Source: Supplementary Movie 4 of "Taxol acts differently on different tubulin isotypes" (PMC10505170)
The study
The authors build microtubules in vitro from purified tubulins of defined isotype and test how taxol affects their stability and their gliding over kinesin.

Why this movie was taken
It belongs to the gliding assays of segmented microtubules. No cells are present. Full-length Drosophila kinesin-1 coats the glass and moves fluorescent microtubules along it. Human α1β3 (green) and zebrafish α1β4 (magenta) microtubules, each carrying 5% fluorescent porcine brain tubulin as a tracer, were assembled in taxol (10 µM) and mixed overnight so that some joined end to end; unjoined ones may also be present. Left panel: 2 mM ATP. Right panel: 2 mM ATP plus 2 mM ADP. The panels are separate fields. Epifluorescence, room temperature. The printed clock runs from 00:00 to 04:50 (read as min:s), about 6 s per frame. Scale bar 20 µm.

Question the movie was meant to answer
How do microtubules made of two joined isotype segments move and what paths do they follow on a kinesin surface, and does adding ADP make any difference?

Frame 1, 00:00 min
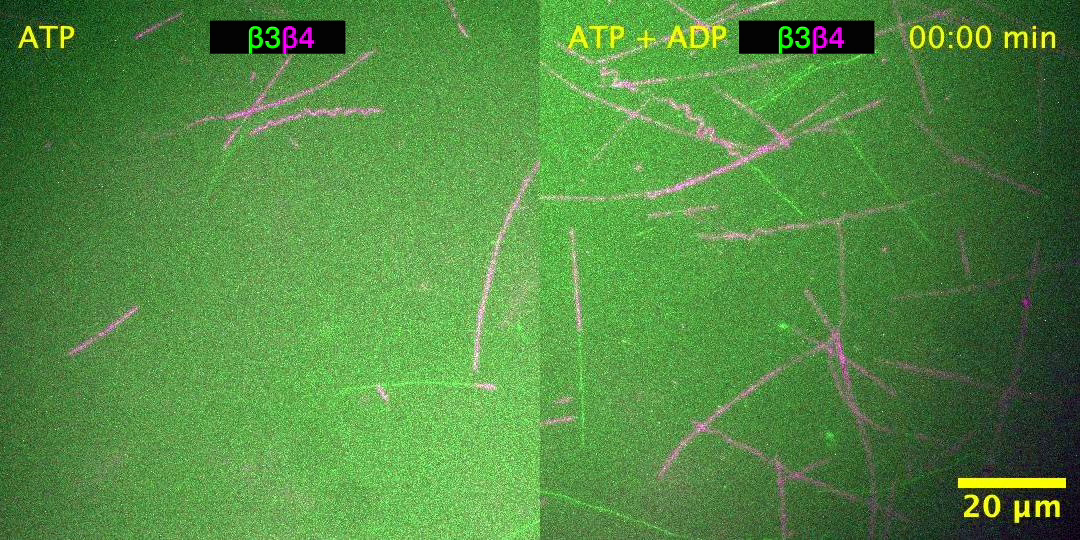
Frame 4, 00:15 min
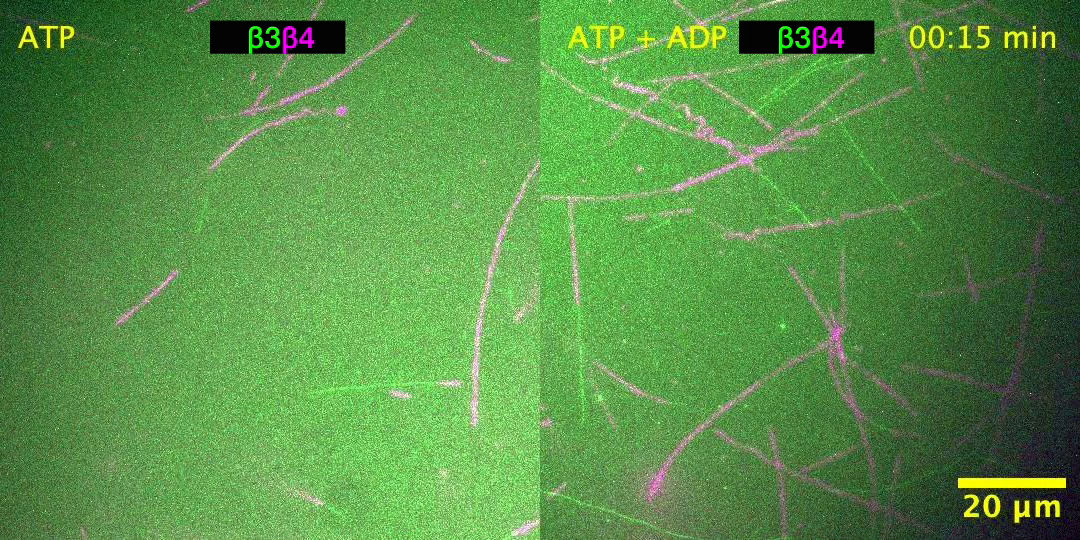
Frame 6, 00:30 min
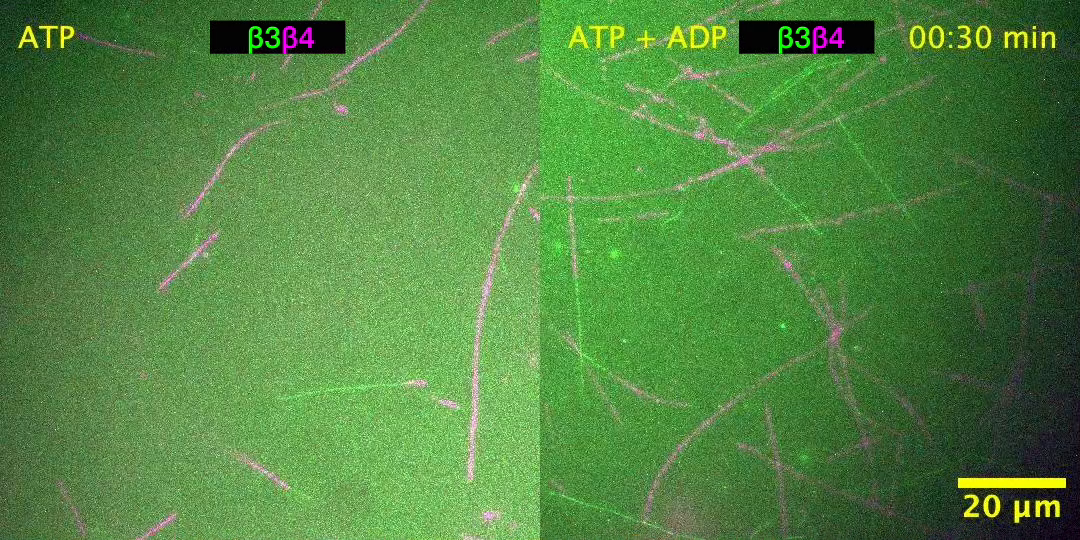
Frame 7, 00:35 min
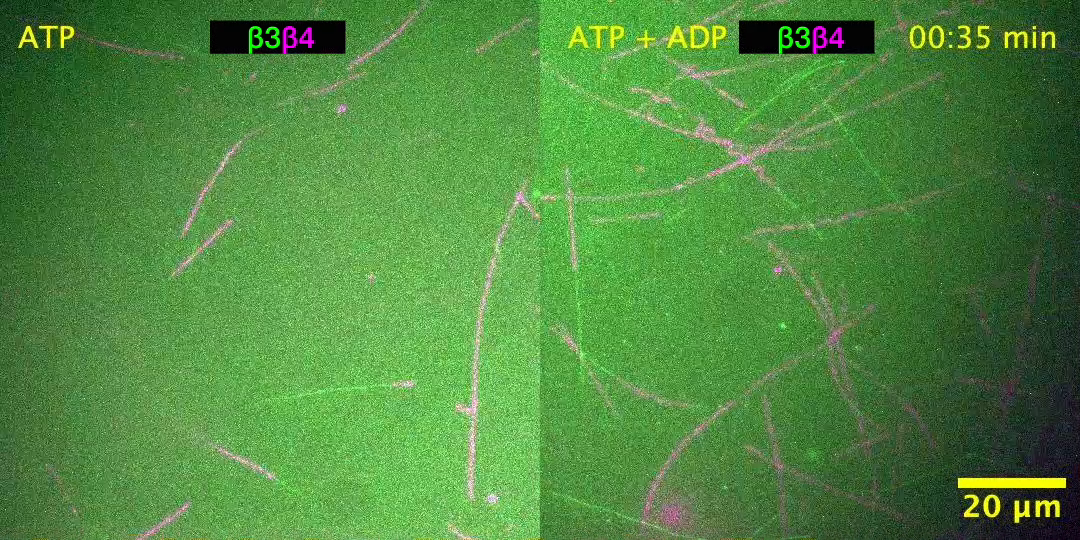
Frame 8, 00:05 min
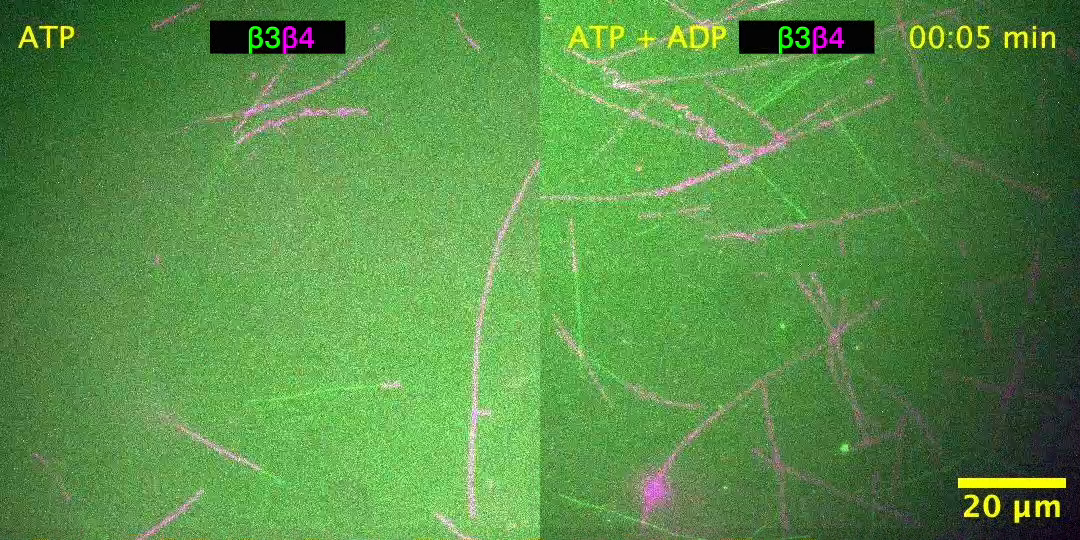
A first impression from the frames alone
Fast β4 behind a slow β3 leader glides along a sinuous, repeatedly kinked path instead of a line. Seen: the β4 stretch travels as a zigzag behind a β3 leader creeping at about 0.18 µm/s, while lone or β4-led β4 in the same field moves at 0.3-0.35 µm/s and stays straight or gently curved. Swings grow from about 1.2 to 2.2 µm by 02:45, and the squiggle persists clear of the first crossing (frame 25). Inference: the join forces one contour to contain two lattices that the motors drive at different speeds, so β4 has excess length that must buckle sideways. The later smooth β4 ahead of the knot argues against a permanently helical lattice. There is only one clear example with ADP.

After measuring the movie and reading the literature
Fast microtubule tail snakes behind its slow leader
When a slow microtubule segment leads a fast one over a motor-coated surface, the fast part takes a wavy path, as the paper itself reports; in the two filaments measured well, the bends stayed fixed on the glass while the filament slid through them.

What is not tested comes first: no force was measured, β3-led and β4-led filaments were not counted, and the join itself is inferred from colour and common speed.

Kinesin on the glass moves β4 microtubules faster than β3 ones. The reader saw a β4 stretch squiggle behind a slow β3 leader. That is real in the one filament named. The leader advances at about 0.17 µm/s, while one lone β4 nearby goes at about 0.33 µm/s and stays straight. Contour over chord is 1.12-1.21 for the squiggle and 1.003-1.022 for three traces of straight β4. The waves exist before the first crossing filament and in the gap between the two, so crossings are not the main cause, although the final pile-up sits at one.

It is also the paper's headline, in the abstract, the Results, the movie legend and Fig. 4b-f. Fig. 4c shows better examples than the movie does. Movie 5 repeats it with brain tubulin behind β3, in the one filament measured. Movie 6, viewed by eye, shows mostly straight single-isotype filaments and rare tangles.

I add two measurements. First, in two of two filaments measured well, the bends do not travel with the filament. In Movie 4, profiles 15-30 s apart match in place at 0.93-0.96 in five of six pairs and 0.68 in the other; moved with the filament they give -0.33 to 0.02. Movie 5 agrees in seven of seven pairs. Earlier frames of the same filament agree in five of six pairs. This argues against a helical lattice, and 'beating' does not describe these two. But a gliding tail tends to follow its front anyway, so this may be ordinary. I expected bends to arise next to the join: Movie 4 leans that way, Movie 5 does not, so I drop that.

Second, the reader's excess length at the difference of free speeds is not seen. It would need a contour over chord near 1.9 here, and 1.5 in Movie 5 from the paper's speeds. The measured values are 1.12-1.21 and 1.15-1.29, lower bounds because tracing cuts corners, and axial length is steady while head and tail advance together at about 0.19 µm/s. β4 is probably slowed by its load, which is an inference. One bend did grow in place from 1.5 to about 2.5 µm and then held.

Cautions: overlapping filaments after frame 30 and a file with one repeated and one misplaced frame. Observation confirmed, cause broadly supported, both already published: low score.

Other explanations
(1) Permanently helical or kinked β4 lattice: about 3%. Such bends would travel with the filament; they do not. (2) Crossing filaments as obstacles: about 10% as main cause. Against: wavy before the first crossing and between the two. For: the late pile-up sits at the second crossing (frames 38-50). (3) A locally stuck or rough surface, or dead motors: about 12%. Tangles occur without any join in Movie 6. Against: the tip advances steadily. (4) Unjoined filaments sharing a track: about 5%. Leader, head and tail speeds are close, but the join is not resolved. After about frame 30 other filaments overlap the track. (5) For the fixed bends, ordinary path following is the simple null: any gliding filament's tail tends to follow its front. One lone curved β4 in ATP also scores higher in place than comoving, though the smooth curve separates them poorly (0.57-0.91 against 0.30-0.74, 3 pairs). (6) Drift or frame order: excluded for frames 20-30.

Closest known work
PMC10505170 (opened): same movie, same observation and cause. What is left: bend position over time and the contour/chord comparison with free speeds. PMC12056559 (opened, passages): simulated filaments pinned at one end buckle, rotate or beat, with clamping by motors near the pin; differs in having a fixed pin and direction-reversing motion, not a slow moving leader. PMC9719553 (abstract opening only): strong bending after leading-tip pinning; no segment speed mismatch. PMC8866476 (abstract opening only): path persistence of gliding microtubules; no compression by a slow leader.

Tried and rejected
(1) 'Bends form next to the join': Movie 4 weakly for, Movie 5 against; dropped. (2) Coarse contour traces cut corners and gave 1.01-1.10; replaced by ridge traces, still lower bounds. (3) Hand-placed join drifted and gave false lengthening; replaced by a threshold. (4) An apparent join break in ATP (wavy β4 straightens and passes the β3 at frames 5-9): step speeds 0.29-0.97 µm/s too scattered, not used. (5) Against 'must buckle': a β3-led filament with a short β4 tail (about 4 µm) glides straight in ATP; a short tail carries little push, so this limits and does not refute. (6) Pairs against fixed bends: frames 4-7 (r 0.13 early filament), 5-7 (0.20, second squiggle), 23-28 (0.68); in none does the comoving shift fit better.

